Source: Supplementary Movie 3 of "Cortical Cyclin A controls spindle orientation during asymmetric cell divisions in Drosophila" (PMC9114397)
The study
The authors image the bristle (mechano-sensory organ) lineage in the notum of living Drosophila pupae and ask how the cell cycle, planar cell polarity and division orientation are coordinated. The precursor pI divides into pIIa and pIIb; pIIb then gives a glial cell and pIIIb, and pIIIb divides into the neuron and the sheath cell. pI and pIIa divide in the plane of the epithelium, pIIb and pIIIb orthogonally to it.

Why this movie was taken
It follows Cyclin A in the pIIIb division of a control pupa, for comparison with the other precursors. Genotype pneurD-H2B::RFP; CycA::eGFP. Red: histone H2B::RFP, marking nuclei/chromosomes of sensory lineage cells. Green: Cyclin A tagged with eGFP at its own gene. Single panel, dorsal view, posterior to the right; each frame combines a z-stack with 1 µm steps, one every 3 min. The description says imaging started at 16 h after pupal formation; whether this clip starts then is unsure. No clock or scale bar is visible in the frames seen.

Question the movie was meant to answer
Where is Cyclin A within the pIIIb cell before and during its division, and does its distribution change over time?

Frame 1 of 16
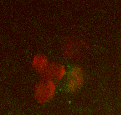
The bristle lineage builds a sensory organ from one precursor through stereotyped asymmetric divisions. By the pIIIb stage, it normally comprises pIIIb, its glial sister and the two pIIa daughters, the future shaft and socket cells. Only pIIIb still has to divide, producing neuron and sheath cell along the apico-basal axis. Cyclin A, a Cdk1 partner, accumulates in S/G2 and is destroyed in early mitosis. In other Drosophila cells it is largely cytoplasmic in interphase and enters the nucleus around prophase. The movie asks where this pool sits as pIIIb commits to division, and whether it is spread evenly or concentrated on one side.

One cell, the most posterior of the strongly labelled cluster, carries clear CycA::eGFP, so it is probably pIIIb. Its H2B::RFP nucleus is still oval with no resolved chromosomes, placing it before overt mitosis. Cyclin A is about twice as strong over the nucleus as in the haze around it, which fits late G2 or the start of prophase; because the z-stack is combined, cyclin above or below the nucleus could look nuclear. The haze extends toward the sisters, with a few spots whose origin is uncertain. The three Cyclin A-poor nuclei are probably the glial cell and pIIa daughters, though I cannot assign them individually. A fainter fifth nucleus exceeds the four expected. Since the neuralized promoter labels sensory-lineage cells, it may be a deeper lineage cell or a weakly expressing neighbour.

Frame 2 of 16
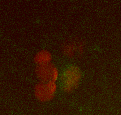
PIIIb remains in late interphase or very early prophase, with no visible step into mitosis over these 3 minutes. Its H2B::RFP still fills a broad, rounded nucleus without resolved chromosomes, and Cyclin A persists, so its mitotic destruction has not visibly begun. The cyclin still overlaps the nucleus, with a weaker pool just outside it, clearest on the side facing the sister cells. That bias need not mean polarised Cyclin A: an off-centre nucleus would leave more cytoplasm on that side, and combining the z-stack hides any apico-basal asymmetry.

The discrete spots seen earlier do not persist in the same places, so they are either mobile or noise and give no evidence of a stable cortical pool. The Cyclin A-poor sister nuclei have shifted into a closer column, probably through small cell rearrangements or tissue movement, without signs of dividing.

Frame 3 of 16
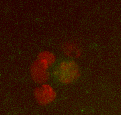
PIIIb still holds its Cyclin A and has not visibly entered mitosis, though it may be nearing prophase. Its nucleus has changed from oval to nearly round, while its H2B::RFP is no patchier than 3 minutes ago or than in a non-dividing sister, so chromatin condensation is not yet apparent. Rounding could reflect swelling before division, or just the nucleus tilting or moving within the cell.

Cyclin A overlaps the whole nucleus and has risen slightly there, so the cyclin is probably still accumulating. The weaker pool outside it again lies on the anterior side, facing the sister cells. Its recurrence makes random noise an unlikely cause. It still fits a cytoplasm displaced to one side by an off-centre nucleus as well as it fits true enrichment, and no sharp cortical crescent has formed.

The Cyclin A-poor sister nuclei have shifted again: two now overlap more and the third stands apart. The brighter wedge where the two meet is probably their superimposed signals in the combined stack, rather than condensed chromatin.

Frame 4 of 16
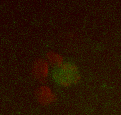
PIIIb has entered prophase: its chromatin is condensing while Cyclin A stays concentrated over the nucleus. In 3 minutes the fairly even H2B::RFP has broken into separate dense patches, mostly round the nuclear margin with paler gaps between them. The sister nuclei show no such change, so this is a real step in pIIIb rather than weak signal. Chromosomes condensing beneath a still-closed envelope would look like this.

CycA::eGFP has risen a little more and still fills an area about the size of the nucleus, with a weaker halo around it in the same proportion as before. The nuclear pool has therefore not visibly spilled into the cytoplasm, and envelope breakdown has probably not happened. In early Drosophila embryos Cyclin A is likewise nuclear early in mitosis, and its release at envelope breakdown is proposed to time cytoplasmic events (PMC4331435). The pool remains slightly offset toward the sister cells, broadly and without a cortical crescent.

H2B::RFP has dimmed in all nuclei together with its own background, while Cyclin A has not, so a change in recording of that channel is likelier than chromatin loss.

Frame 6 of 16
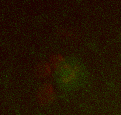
PIIIb breaks down its nuclear envelope in the last 3 minutes of this 6-minute interval and passes from prophase to prometaphase. In the first 3 minutes Cyclin A stayed compact and reached its highest level over the nucleus, about a quarter to a third above the start of the movie, while H2B::RFP drew into well-separated clumps round the nuclear margin. Then the cyclin abruptly spread around the chromatin on all sides: its area grew by about a third and its peak fell by about a fifth, but its total stayed the same. That is how a nuclear pool mixes with the cytoplasm of a rounding cell, so dilution, rather than destruction, explains the thinning.

H2B::RFP now forms a smaller, broken ring, probably condensed chromosomes in prometaphase. A ring seen from above would suit an apico-basal spindle, but this shape alone does not establish one.

The anterior bias of Cyclin A disappeared as the cell approached envelope breakdown, which favours an off-centre nucleus or pool over a stable polarised one. Its released cyclin is spread almost evenly round the cell, with no cortical crescent.

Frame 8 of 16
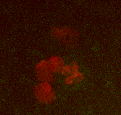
PIIIb is in prometaphase and has begun destroying its Cyclin A, with about half gone. Three minutes after the previous note the total was almost unchanged and still surrounded the condensed chromosomes as a broad haze. In the next 3 minutes CycA::eGFP fell by nearly half, leaving a faint, even haze that still fills the cell. The loss follows envelope breakdown by 3 to 6 minutes and comes while the chromosomes are unaligned. In human cells the APC/C can ubiquitinate cyclin A2 even while the spindle checkpoint protects cyclin B1 (PMC6712056), so proteolysis at this stage is expected, though the movie does not report its cause.

The general Cyclin A background is unchanged over these 6 minutes, which argues against a loss of sensitivity in that channel. H2B::RFP brightened in every nucleus along with its background, so that gain comes from recording.

The condensed chromosomes form an open, lobed rosette beside the intact sister nuclei. That is how a prometaphase ring looks from a spindle pole, so it suits an apico-basal spindle, though the spindle itself is unlabelled. No separated chromosome sets are visible, and the residual cyclin shows no crescent.

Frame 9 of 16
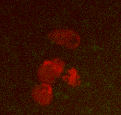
PIIIb completes the destruction of Cyclin A as it draws its chromosomes together. In 3 minutes the half-strength haze that still filled the cell has fallen to background, while the open rosette has collapsed into a short, dense bar with small lobes on both sides. The lobes are probably chromosome arms or chromosomes not fully aligned, so the cell is probably finishing congression to a metaphase plate or just starting anaphase. H2B::RFP has brightened much more in this chromatin than in the sister nuclei, and its area has nearly halved, so the compaction is real.

A bar lying across the anterior-posterior axis could be a plate seen partly edge-on, so the spindle may now be tilted rather than strictly apico-basal. Two chromosome sets separating in depth could also overlap this way; no separated sets are visible to decide.

No crescent of CycA::eGFP is left at the cell edge. Its disappearance while H2B::RFP is bright and the surrounding Cyclin A background is steady supports true loss, completed at about the time of alignment and before chromosome sets visibly separate. The two pIIa daughters and the glial cell, wherever they lie among the sister nuclei, stay in interphase.

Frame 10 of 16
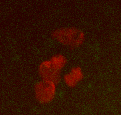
PIIIb has probably finished gathering its chromosomes and is in late metaphase or has begun anaphase, which this view cannot tell apart. In 3 minutes the dense bar with protruding lobes has become a smoother, broader and more even mass, so the stray arms or chromosomes have been drawn in. Its H2B::RFP peak is slightly lower, as expected if the same chromatin now covers more area, though a depth change could contribute.

A shallow notch on the anterior side gives this mass two lobes. They could be sister sets starting to part and overlapping in the combined stack, as an apico-basal division would look from above, or just an irregular, tilted plate. No gap between sets is visible.

CycA::eGFP has not recovered around the chromatin. Two faint spots beyond it shift with the tissue, but they are near noise and cannot be assigned to pIIIb, so they do not show residual polarised cyclin. The sister nuclei remain in interphase.

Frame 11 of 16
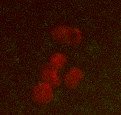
PIIIb has probably passed through anaphase and is reforming nuclei in telophase. Over these 3 minutes its compact, two-lobed chromatin has become a larger, rounded oval with softer edges; the anterior notch has largely filled, and H2B::RFP is dimmer, while the sister nuclei keep similar brightness. The same histone spread over more area is what decondensing chromatin would show. This makes anaphase the better reading of the previous frame's two lobes, rather than late metaphase.

Only one outline is resolved. Neuron and sheath nuclei stacked apico-basally would overlap like this from above, so it fits an orthogonal division but does not prove that two nuclei exist.

CycA::eGFP remains near background over this chromatin, so the cyclin has not visibly reaccumulated. A faint patch persists beside the neighbouring sister nucleus, but its owner is unclear. The bright strip in the middle sister is probably nuclear overlap or dense chromatin, not mitosis.

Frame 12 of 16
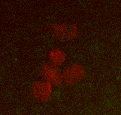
PIIIb's progeny are probably continuing mitotic exit, with chromatin decondensing and nuclei re-expanding after division. Over these 3 minutes the posterior H2B::RFP mass has become broader, more even and dimmer, and it now nearly touches the middle sister nucleus. The small anterior sister nucleus stays bright, so the dimming is not uniform across the cluster. Some of it could still come from depth, since the faint nuclei away from the cluster have also dimmed. Spreading and dimming together continue the previous step, which strengthens the case for telophase or early interphase.

The broad outline could hold neuron and sheath nuclei stacked along the apico-basal axis, but no boundary separates them, so the orthogonal division remains inferred.

CycA::eGFP over this chromatin stays near background, with no reaccumulation and no crescent inherited by one side. This is expected if the new cells are leaving the cycle, though it is too early to show that. The middle sister's bright strip has softened into a diffuse patch, further arguing against mitosis there.

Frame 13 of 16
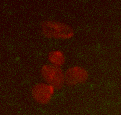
PIIIb's progeny have probably settled into early interphase, with little visible change in these 3 minutes. Their H2B::RFP still forms one broad, even, rounded mass of similar brightness, so the rapid spreading and dimming of the previous two steps has slowed, as expected once nuclei have largely re-expanded. No boundary divides it, so stacked neuron and sheath nuclei remain an inference.

CycA::eGFP has not returned over this chromatin. That gives several frames without reaccumulation since mitosis, consistent with a new G1 or cell-cycle exit, but too short to distinguish them. The faint patch beside the sister nucleus farthest from the small bright one is now more diffuse and still has no clear owner.

That sister's bright margin, already present, has sharpened into a short strip where it meets the middle nucleus. Overlap or dense chromatin is likelier than mitosis, since the rest of the nucleus stays evenly labelled. The middle outline has lengthened, and could hide two overlapping nuclei, so nuclear counts here are uncertain.

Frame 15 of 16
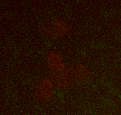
PIIIb's progeny now probably show as two nuclei, the best evidence so far that the division gave two daughters, the presumed neuron and sheath cell. In the first 3 minutes the single rounded H2B::RFP mass became two overlapping outlines, a dimmer one beside the middle sister and a brighter one posterior to it. Such partial overlap would suit nuclei at different depths that slide sideways after an apico-basal division, or a division tilted toward the anterior-posterior axis, though a nucleus hidden under the middle sister and now exposed could look similar.

In the next 3 minutes H2B::RFP faded in every nucleus together with its own background, so a change in recording is likelier than chromatin loss. Relative to that dimmer signal, the posterior outline stays distinct, separated by a clear dip, while the inner one increasingly overlaps the middle sister. The Cyclin A background did not fade, so the absence of CycA::eGFP over both daughters remains good evidence that it has not reaccumulated. The faint patch beside the sister nucleus persists without an owner. That sister's bright margin dims with the rest but remains, and nothing shows it dividing.

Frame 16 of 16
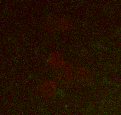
The pIIIb progeny show no visible new step in these last 3 minutes and are probably still in early interphase. Their H2B::RFP has faded slightly further along with that of the other nuclei, so recording or bleaching is likelier than a chromatin change. The posterior presumed daughter remains a distinct outline, while the inner one now merges with the middle sister, whose shape can no longer be told apart from it. The neuron-sheath pair therefore stays an inference.

CycA::eGFP has not returned over them. The persistent patch beside the sister nucleus is slightly clearer and lies outside any H2B::RFP nucleus. Because Cyclin A is tagged at its own gene, and patches of similar strength occur away from the cluster, this is probably an unlabelled epidermal cell rather than cyclin inherited from pIIIb.

Overall, pIIIb held Cyclin A mostly over its nucleus, with a weaker cytoplasmic pool, through prophase. The cyclin spread evenly through the cell at about the time of envelope breakdown, halved in prometaphase and was gone when the chromosomes gathered into a bar. No stable crescent appeared, though combining the z-stack cannot exclude apico-basal asymmetry.

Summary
The bristle lineage builds a sensory organ through successive asymmetric divisions, and pIIIb makes its neuron and sheath cell. Cyclin A helps drive mitotic entry with Cdk1. Counting 3 min per frame from the start of the clip, the probable pIIIb cell held Cyclin A mainly over its nucleus, with a weaker cytoplasmic halo, from 0 to 12 min, while the level rose by about a quarter to a third. Its chromatin condensed into patches from 9 min, so the cyclin was still nuclear in prophase. Between 12 and 15 min the cyclin spread through the cell without loss, probably at nuclear envelope breakdown. Between 18 and 21 min about half was lost, while the chromosomes formed an open rosette, and the rest was gone by 24 min, when they had gathered into a dense bar. Chromatin broadened and softened from 30 to 33 min, as expected in telophase. Two overlapping outlines at 39 min probably were the daughters; the posterior one stayed distinct to 45 min, while the inner one merged with a sister. Cyclin A did not visibly return, and the sister cells stayed Cyclin A-poor without dividing.

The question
Largely answered. Before division, Cyclin A was about twice as strong over pIIIb's nucleus as around it, in prophase as well as before (frames 1-5). A weaker halo lay mainly on the anterior side facing the sisters in frames 1-4; this bias was broad, faded before envelope breakdown, and could simply reflect an off-centre nucleus or pool. The cyclin then filled the rounded cell almost evenly (frames 6-7), halved by frame 8 and reached background by frame 9. Its distribution and amount therefore changed clearly: nuclear, then even through the cell, then gone. I saw no stable cortical crescent. In the authors' control recording of pIIa and pIIb, the marked crescent is a sharp line several times brighter than the cytoplasm, and nothing like it appears here. That agrees with the authors' description that pIIIb never forms one. This movie alone cannot exclude a weak crescent or apico-basal polarity, because the z-stack is combined, the signal is noisy and neither membrane nor spindle is labelled.

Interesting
Cyclin A loss began before the chromosomes gathered into a bar: about half went while they were an open rosette, and the rest as they compacted. Proteolysis probably starts in prometaphase, 3 to 6 min after envelope breakdown and independently of full alignment, as for human cyclin A2, which is ubiquitinated while the spindle checkpoint is active (PMC6712056). I am fairly sure of the order, since the Cyclin A background stayed steady while only H2B::RFP recording varied. The control pIIa cell loses its cyclin in the same sequence. Faster imaging with a lamin or spindle marker, and APC/C inhibition, would test the cause.

The larger non-dividing sister nuclei had a bright histone strip, often on the side facing pIIIb, seen in many frames. It could be clustered heterochromatin held in a consistent orientation, perhaps relative to tissue polarity. Confidence is low because overlapping nuclei can mimic it. Separate z-slices with HP1 or a centromere marker, in wild-type and polarity mutants, would distinguish these.

The sister nuclei changed neighbours around pIIIb, and the smallest stood apart by frame 12. This could be cell rearrangement, glial movement or nuclear migration within stationary cells. The displacement is fairly certain, its cause is not. Membrane and glial (Repo) markers with three-dimensional tracking would separate these possibilities.

